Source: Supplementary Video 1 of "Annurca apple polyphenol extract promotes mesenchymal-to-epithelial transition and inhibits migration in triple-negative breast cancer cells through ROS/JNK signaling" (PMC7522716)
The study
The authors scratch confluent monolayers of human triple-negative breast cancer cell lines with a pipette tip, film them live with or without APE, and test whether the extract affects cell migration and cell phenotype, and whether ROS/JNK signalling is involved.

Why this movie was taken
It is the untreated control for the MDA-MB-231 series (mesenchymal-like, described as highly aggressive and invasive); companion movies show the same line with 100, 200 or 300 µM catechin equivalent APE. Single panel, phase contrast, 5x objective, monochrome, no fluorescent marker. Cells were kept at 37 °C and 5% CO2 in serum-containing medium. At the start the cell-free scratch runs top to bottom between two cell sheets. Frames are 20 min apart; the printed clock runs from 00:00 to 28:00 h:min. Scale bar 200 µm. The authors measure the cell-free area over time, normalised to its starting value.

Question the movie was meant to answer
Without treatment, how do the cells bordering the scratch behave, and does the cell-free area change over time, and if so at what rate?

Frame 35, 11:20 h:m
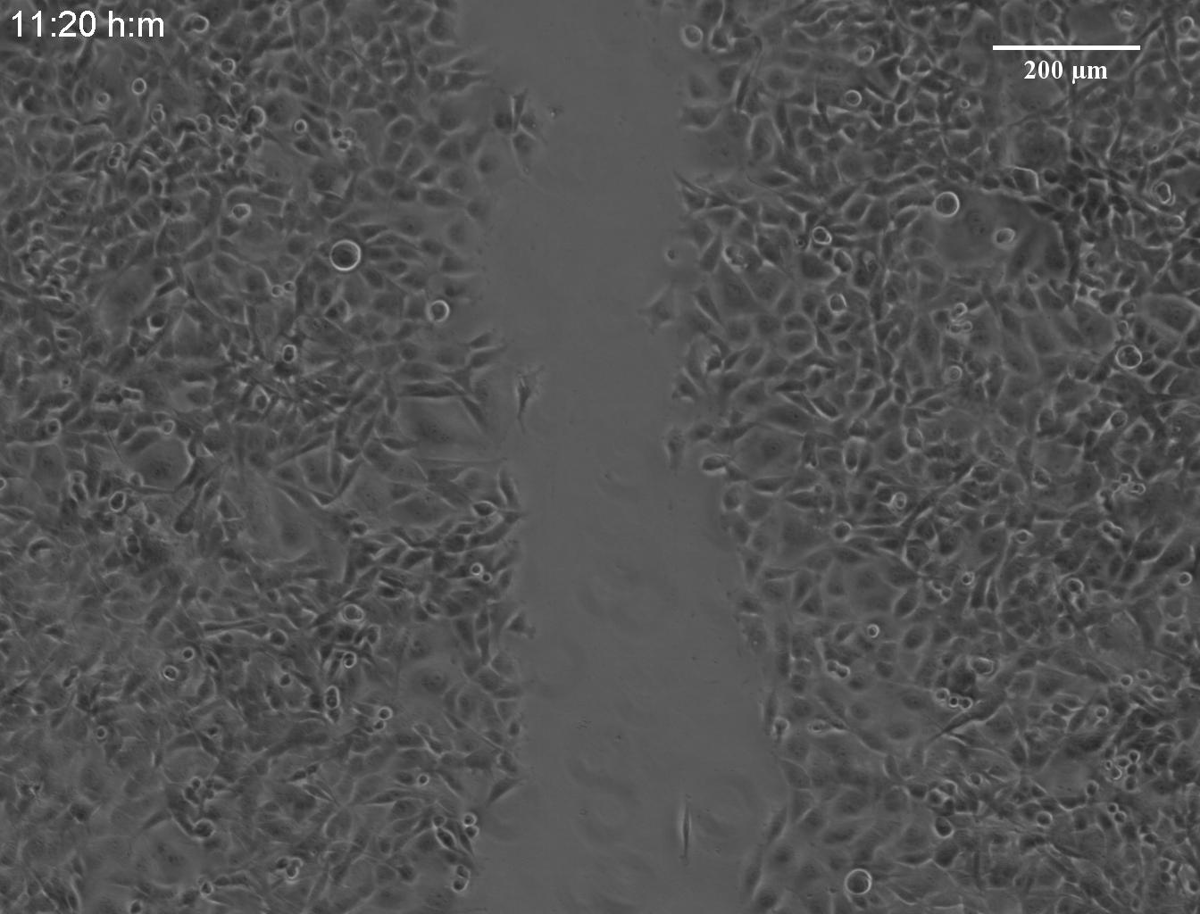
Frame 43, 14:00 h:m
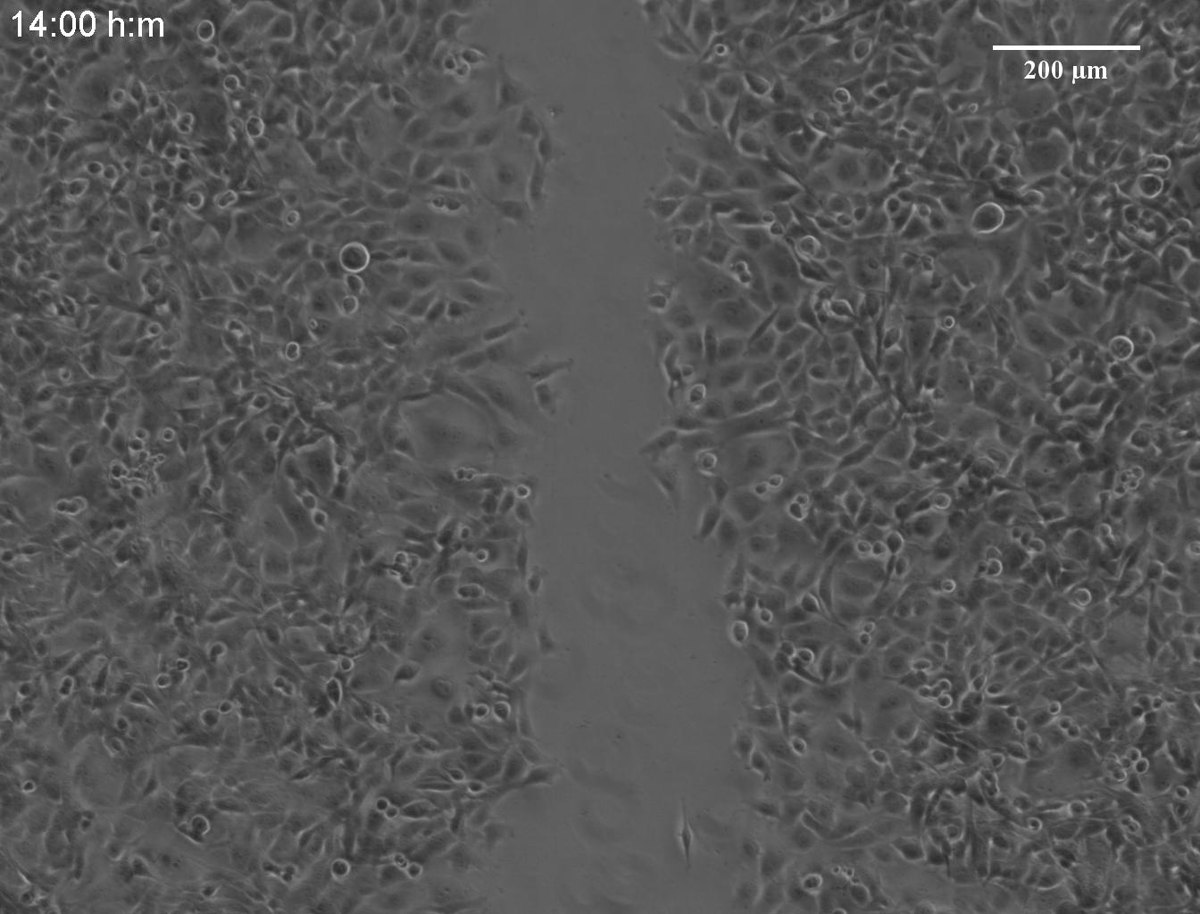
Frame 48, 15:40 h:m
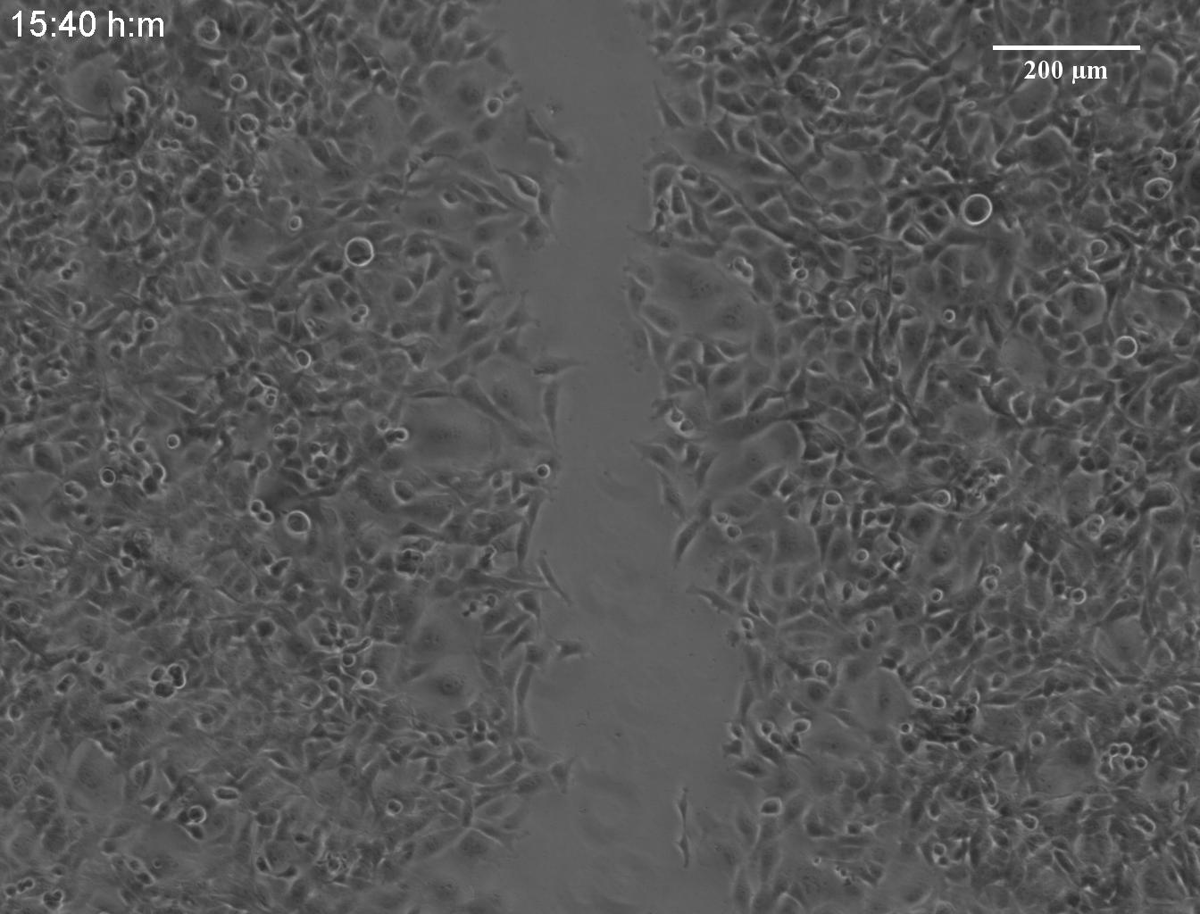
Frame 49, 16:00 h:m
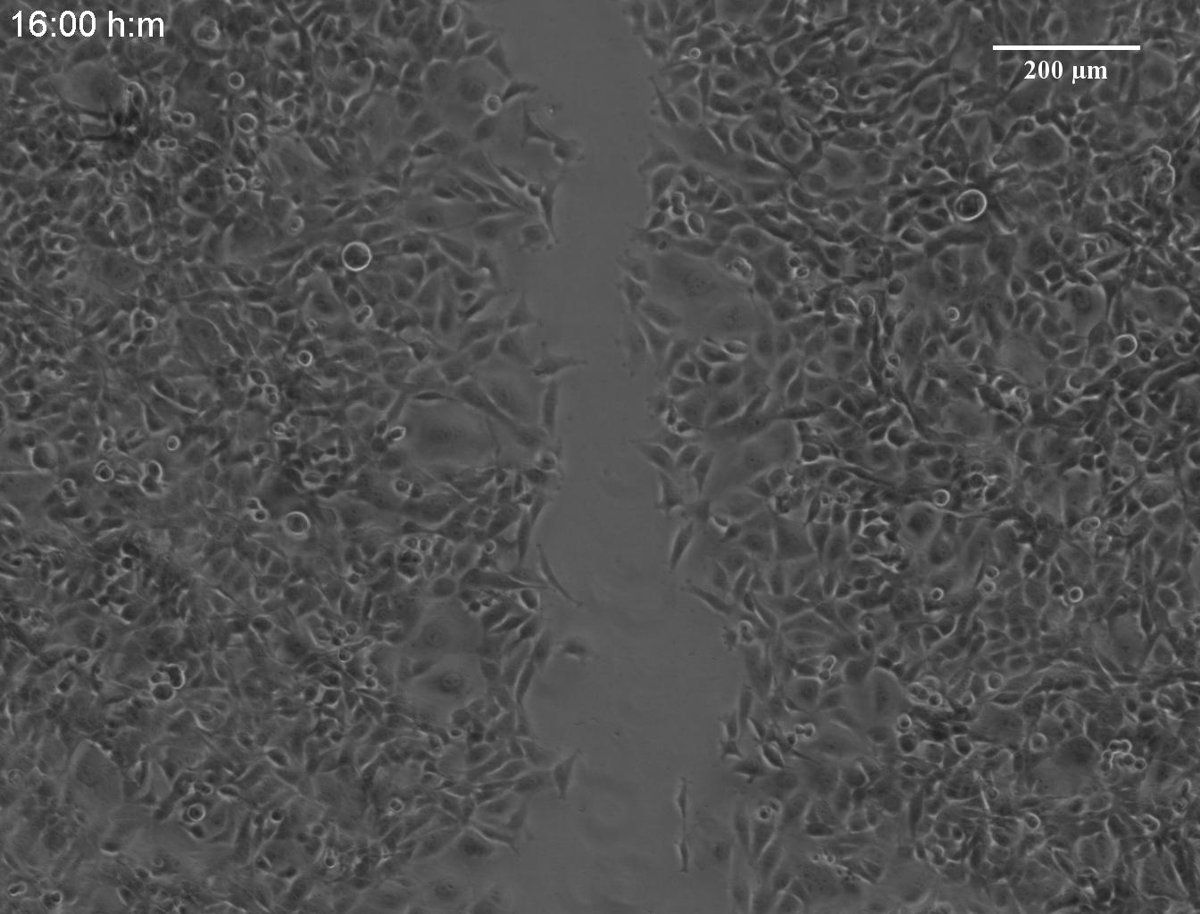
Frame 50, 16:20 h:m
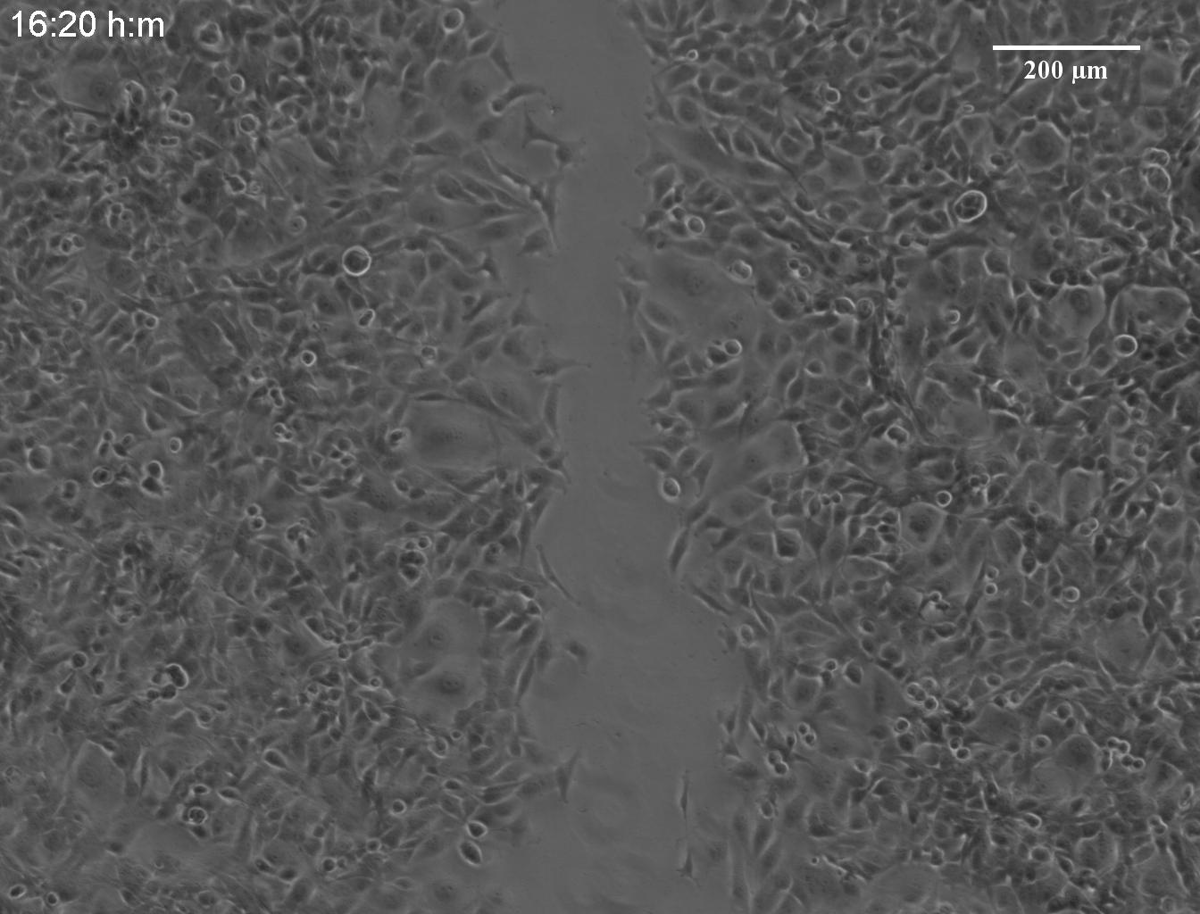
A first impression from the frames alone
A further cell, missed in the notes, rounds by about 11:00 and stays round and single for about 17 h. A smooth phase-bright cell, roughly 30 µm across, is at nearly the same place in every close-up from 11:00 to 28:00. It looks somewhat smaller later and shows a small lobe near the end. With the two giants and the single round cell beside the seam (seen from about 18:20), at least four cells in one untreated field remain round far longer than a normal mitosis of about an hour, as several border cells show here. Established knowledge: aneuploid cancer cells can arrest in mitosis or die round. Inference: spontaneous arrest may be fairly common in this control, which matters because round cells could be attributed to the extract in treated movies.

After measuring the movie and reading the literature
Some cells stay ball-shaped for many hours
In one film of untreated breast cancer cells, one cell balls up in place and stays round for the remaining 17 hours, as three larger round cells also do for 10 hours or more; whether these are stalled divisions or dying cells cannot be told from the film.

What cannot be tested comes first: the movies carry no DNA, spindle or viability signal, so mitotic arrest and death in a round state cannot be separated.

The observation itself holds. In the right sheet of the untreated MDA-MB-231 movie, below and right of the largest flat cell, a smooth round cell is absent at 10:40, present at 11:00, and still round and single when the film stops at 28:00. A ring detector that also recovers the other three named cells follows it in 50 of 50 frames to frame 83; the last two were followed by eye. It starts about 31 µm across, falls to about 25.5 µm, then becomes oval or lobed. The other round cells also shrink somewhat after rounding, but less.

All 4 of 4 named cells stay round for 10 h or more, and 0 of 4 divides before the film ends. Three come from large flat cells that retract within 20-60 min. The target's origin is less clear: a flat region with two dark, nucleus-like bodies.

Stalled mitosis is plausible. The line is described as near-triploid, with extra centrosomes in about a third of cells, and extra chromosomes or centrosomes are reported to lengthen mitosis (a title in a reference list). In the 100 µM movie a giant rounds, waits about 10 h and breaks into several bodies, which may be a multipolar division or apoptosis. But in 3 long-round cells whose end was examined, none gave clear daughters, and shrinkage favours dying. I put arrest and death without mitosis at about 45% each.

Long round tracks occur in the control and in 3 of 3 treated MDA-MB-231 movies, so a long-round cell alone is not a sign of the extract. Rates are not comparable, because image quality and covered area differ. None of similar size was found in one MDA-MB-468 control, where the detector is poorly validated. There is one independent untreated MDA-MB-231 field, since Video 9 repeats Video 1.

The paper does not describe these cells. It estimates treated doubling times from mitosis counts; whether long-round cells entered those counts is not stated. A link between size and round time is weak and inconsistent.

The nearest paper opened, PMC9960874, describes giant MDA-MB-231 cells after doxorubicin. What remains new is only an unmarked, untreated example. Imaging DNA and tubulin with a death dye would decide.

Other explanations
1) Retraction and death, or a dead or dying cell pushed out onto the sheet, without mitosis: about 45%. For: shrinkage, more uniform interior from fr 48, lines of neighbours visible within its outline at fr 56-57, crowded sheet, no clear division in any long case. Against: no burst or rim loss in 17 h; shape change at fr 75-85 may be active or may be neighbours pushing. Untested: no viability dye. 2) Cell-in-cell: about 5%; an arc lies under it at fr 64-68 but does not enclose it. 3) Debris or a cell that floated in: about 3%; against, it has internal masses and moves like its neighbours. 4) Successive different cells: about 2%; against, 50 of 50 frames tracked plus close-ups of every frame.

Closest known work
Nearest opened: PMC9960874 (keyword passages), polyploid giant MDA-MB-231 cells and mitotic slippage; same line and giant cells, but after doxorubicin and without round-phase times in untreated culture. PMC6721694 (keyword passages), live imaging of multipolar division of polyploid MCF-7 and MGC-803 cells; heat-induced, different lines. Its reference list names Yang et al. 2008, 'Extra centrosomes and/or chromosomes prolong mitosis in human cells' (title only), the closest principle. PMC12121739 (passages): supernumerary centrosomes in about 35% of MDA-MB-231 cells. PMC10602348 (passages): near-triploid, p53 mutant; multipolar spindles under microtubule drugs. Abstracts only: PMC9957731 (ovarian giant cells, time-lapse), PMC4690326, PMC11354328 (induced giant cells). Left as new: only the unmarked observation of four cells round for 10 h or more in one untreated wound field.

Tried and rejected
Cell swapping, debris, splicing: rejected. S9 as an independent control: rejected, same footage. First rim fit: noisy, lost the cell at fr 84; replaced by a check. Dose response: not claimed; detections, focus and cell-covered area differ between movies. Median track length 1.0 h is not a mitosis time, since tracks mix mitoses, debris and broken tracks. Size-duration link: rho 0.10 (p 0.04) control, 0.07 (p 0.19) 100 µM, 0.05 (p 0.49) 200 µM, 0.18 (p 0.04) 300 µM, and the reverse, -0.20 (p 0.03), in MDA-MB-468; not supported as a rule. Proof of mitosis from fate: sought in 3 cells that ended, found in 0.

